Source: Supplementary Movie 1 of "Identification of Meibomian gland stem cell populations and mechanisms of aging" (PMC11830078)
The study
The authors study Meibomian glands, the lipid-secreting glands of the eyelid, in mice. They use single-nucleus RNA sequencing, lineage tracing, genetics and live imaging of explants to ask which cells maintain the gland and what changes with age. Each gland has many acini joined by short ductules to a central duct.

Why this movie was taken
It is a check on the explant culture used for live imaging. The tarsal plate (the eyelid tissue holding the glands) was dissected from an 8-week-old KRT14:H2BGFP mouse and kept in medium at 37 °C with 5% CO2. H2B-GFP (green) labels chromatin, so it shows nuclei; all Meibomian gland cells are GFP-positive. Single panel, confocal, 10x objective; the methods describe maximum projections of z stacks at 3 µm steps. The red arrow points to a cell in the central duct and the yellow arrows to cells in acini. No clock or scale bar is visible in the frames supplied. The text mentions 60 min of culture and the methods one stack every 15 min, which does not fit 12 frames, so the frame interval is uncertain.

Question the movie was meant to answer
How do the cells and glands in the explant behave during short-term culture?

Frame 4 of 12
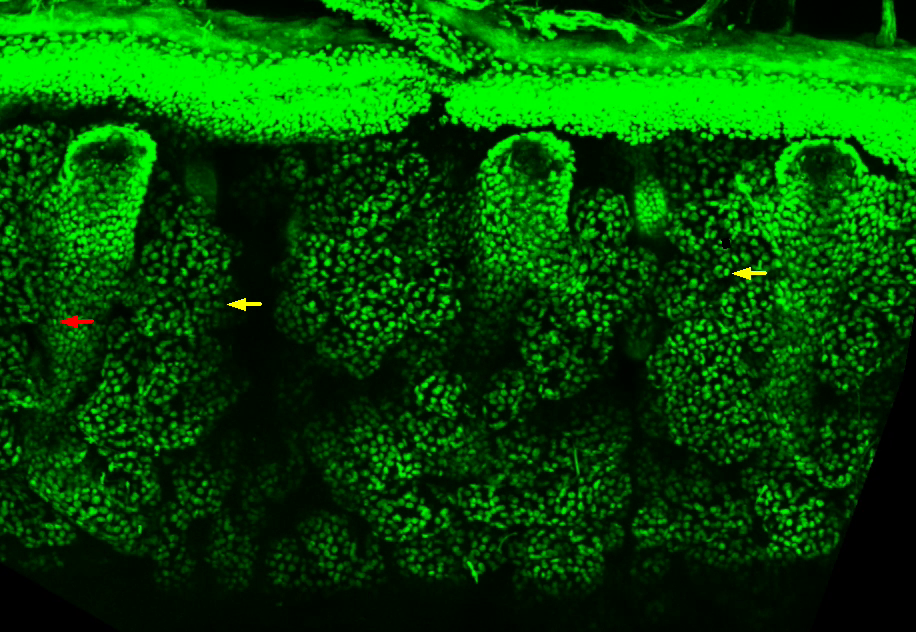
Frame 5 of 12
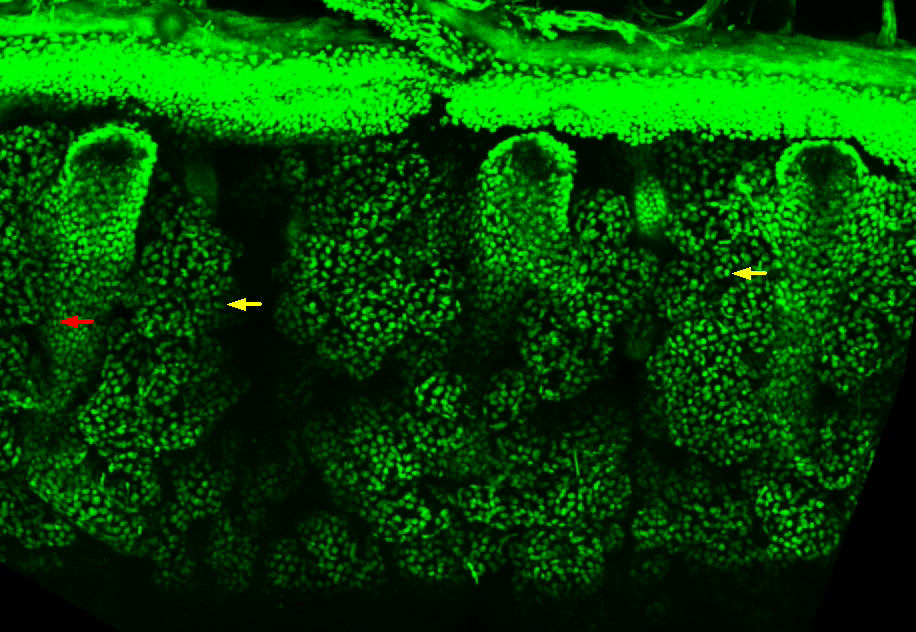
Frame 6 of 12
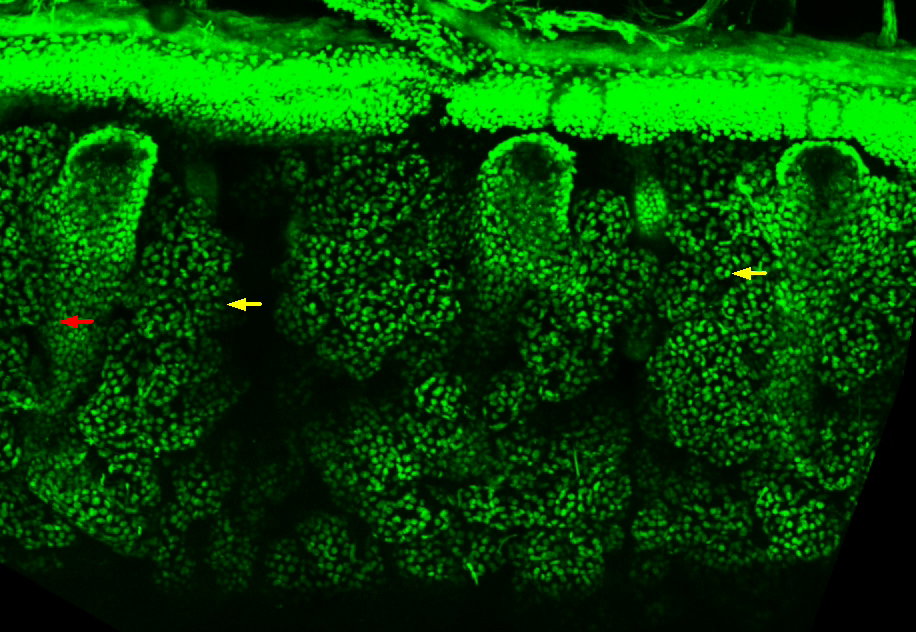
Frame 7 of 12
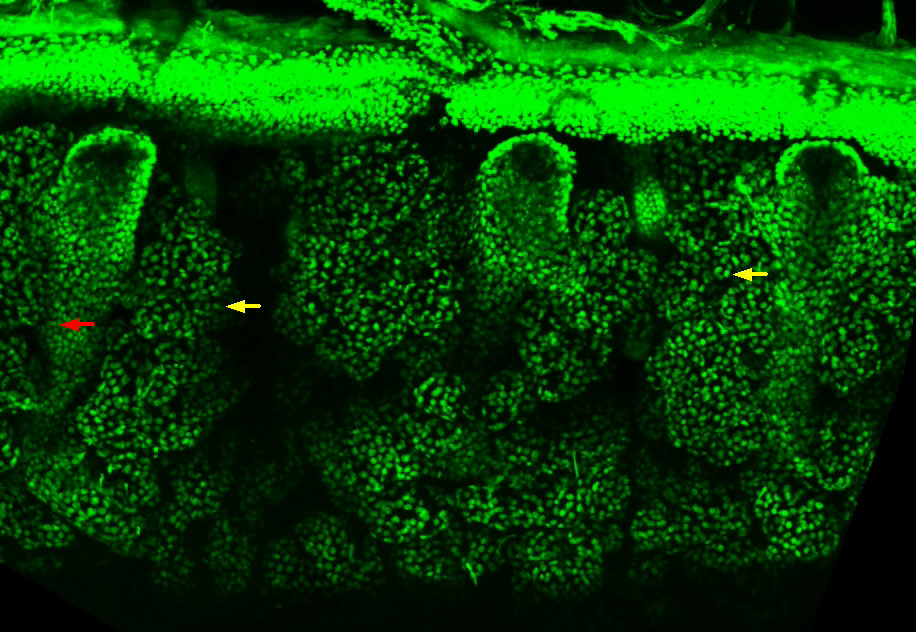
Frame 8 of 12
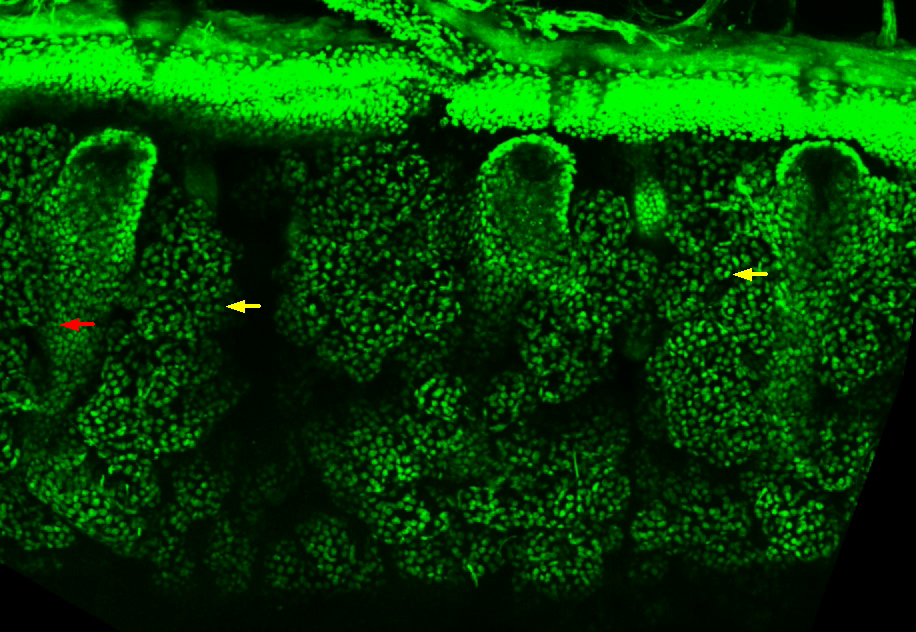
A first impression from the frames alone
Duct cell's metaphase plate turns by about 90 degrees before a probable division. Seen: the bar of condensed chromatin holds its direction early, turns by roughly 90 degrees across frames 5-7 while neighbouring nuclei stay put, keeps the new direction, and is replaced by two spots on either side of it in frame 12. Known: spindle orientation in stratified epithelia can set whether a daughter stays basal or moves suprabasally. Inference: the duct cell may choose its division axis late, which would matter for how the duct renews itself. The nucleus is dim and the projection hides tilt in depth, so the true three-dimensional turn is uncertain.

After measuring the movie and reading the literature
A dividing duct cell's chromosome plate swings sideways
In one cell of a living mouse eyelid gland duct, the bar of packed chromosomes swung by about 70-80 degrees as seen from above while its neighbours barely turned, kept the new direction for five frames, and then split into two spots.

The paper uses this movie to show that Meibomian explants keep dividing, and a red arrow marks a dividing cell in a central duct. The first reader saw its chromosome bar turn before division. The turn is in the pixels, in one cell.

What cannot be tested comes first: the three-dimensional angle, the cell's layer, its spindle poles and its daughters' fate. Only a projection exists, and the movie ends at the first frame of separation.

After drift removal, the bar lies at 97-105 degrees in frames 1-4, roughly along the duct. It is at 82 in frame 5, 17 in frame 6 and 170-178 in frames 7-11. In frame 12 two spots flank the same centre. Ten fit settings give a change of 67-78 degrees, so slightly less than the claimed 90. The same fit on other nuclei gives 0 of 171 above 45 degrees, with a maximum of 31.

Some measurements went the other way. A moment measure accepted the turn at only one of four centres and not with a wide window, and found seven other nuclei above 60 degrees. Viewed, six lie in crowded or refocusing tissue; one is an unexplained gradual change. The fitted peak dims during the turn, and the spots separate 18-33 degrees off perpendicular to the last plate.

One plate rotating in metaphase or late prometaphase fits best, at about 85%. A swap of two nuclei in depth is unlikely: the centre stays within about a pixel, an oblique form lies between, and the signal is continuous. Tilt in depth may contribute. Neighbours near the duct turned by a median of about six degrees.

Neither of the two acinar mitoses shows a clear turn between two stable plates, and Movie 2 cannot resolve a plate. The count is one of three, and one of one in duct. The claim of late axis choice for duct renewal is unsupported: the axis settles five frames before the split.

Supplementary Fig. S4 shows the division but does not mention a turn. Its droplets suggest about five minutes per frame, giving about 50 minutes of plate, close to one published living-skin cell.

Rotation before the final axis is already described or inferred in mouse epidermis and neuroepithelium and Xenopus epithelium. Adult lip explants are the nearest experiment. What is left is a single example in a new tissue (searches): real, ordinary in kind, and worth a note.

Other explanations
1. Two nuclei exchanging in depth: about 8%. For: projection, crowded wall, amplitude dip. Against: centre within 1.1 px, oblique intermediate, continuous disc signal, spots straddle the same centre. Decisive test is the z stack, not available.
2. Disc-shaped plate tilting in depth so that the projected angle is not the true one: a contribution is plausible (about 30%), compatible with the main reading. For: amplitude dip in frames 6-8, though bar length there is inflated by a neighbour.
3. Patch of wall rotating: under 2%; 61 oriented nuclei near the duct changed 0-34 deg, median about 6. Whole rounded cell turning on its own: about 5%, untestable without a membrane marker.
4. First bar is prometaphase, not a bipolar plate: about 15%, overlapping with the main reading; an ordinary time for rotation.
5. Drift, repeated frames, arrow overlay: under 3%.
6. Stress or phototoxicity slowing mitosis: cannot be excluded. At about 5 min per frame the plate lasts about 50 min, near the 42-96 min metaphase in one living-skin cell; at the Methods' 15 min it would last about 150 min, abnormal.

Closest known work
NEAREST: PMC6959978 (opened), mouse embryonic epidermis: metaphase plates randomly oriented, "suggesting that spindle rotation occurs during metaphase"; cites rotation in neuroepithelium, including a 90-degree rotation in zebrafish, and others' rotation in prometaphase. Same: turning before the final axis in a stratified epithelium. Differs: embryo, 3D, many cells, telophase correction.
PMC10881154 (opened): adult mouse lip explants, H2B-GFP, live; 95% of wild-type divisions under 20 deg; raises change between metaphase and anaphase. Closest experiment, but snout epidermis.
PMC5033459 (opened): H2B-EGFP mitosis in living adult skin; passages found do not report plate rotation.
PMC5839792 (opened): Xenopus epithelium; spindles rotate slowly to the cell long axis after reaching metaphase.
PMC12179144 (opened): Hedgehog activation increases spindle rotation and prolongs mitosis in neural progenitors and iPSCs; a lead only.
PMC4958339, PMC3332010 (abstracts only): variable or dynamic spindles in fly and fish epithelia.
WHAT IS LEFT AS NEW: one example in an adult Meibomian duct; two Meibomian searches returned no spindle-rotation report.

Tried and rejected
Wide-window moments: target not detected, 60 of 2,439 others above 60 deg; judged contaminated by neighbours. Tight moments: target accepted at 1 of 4 centres. Replaced by Gaussian fits under ten settings with a matched null; the null sampled only part of the field and stopped at 480 nuclei. The seven call-24 hits above 60 deg were then viewed: none shows a sharp bar that turns and splits; (278, 556) remains unexplained. Patch rotation and repeated frames rejected. Acinar cells and Movie 2 tested as repeats, without success.

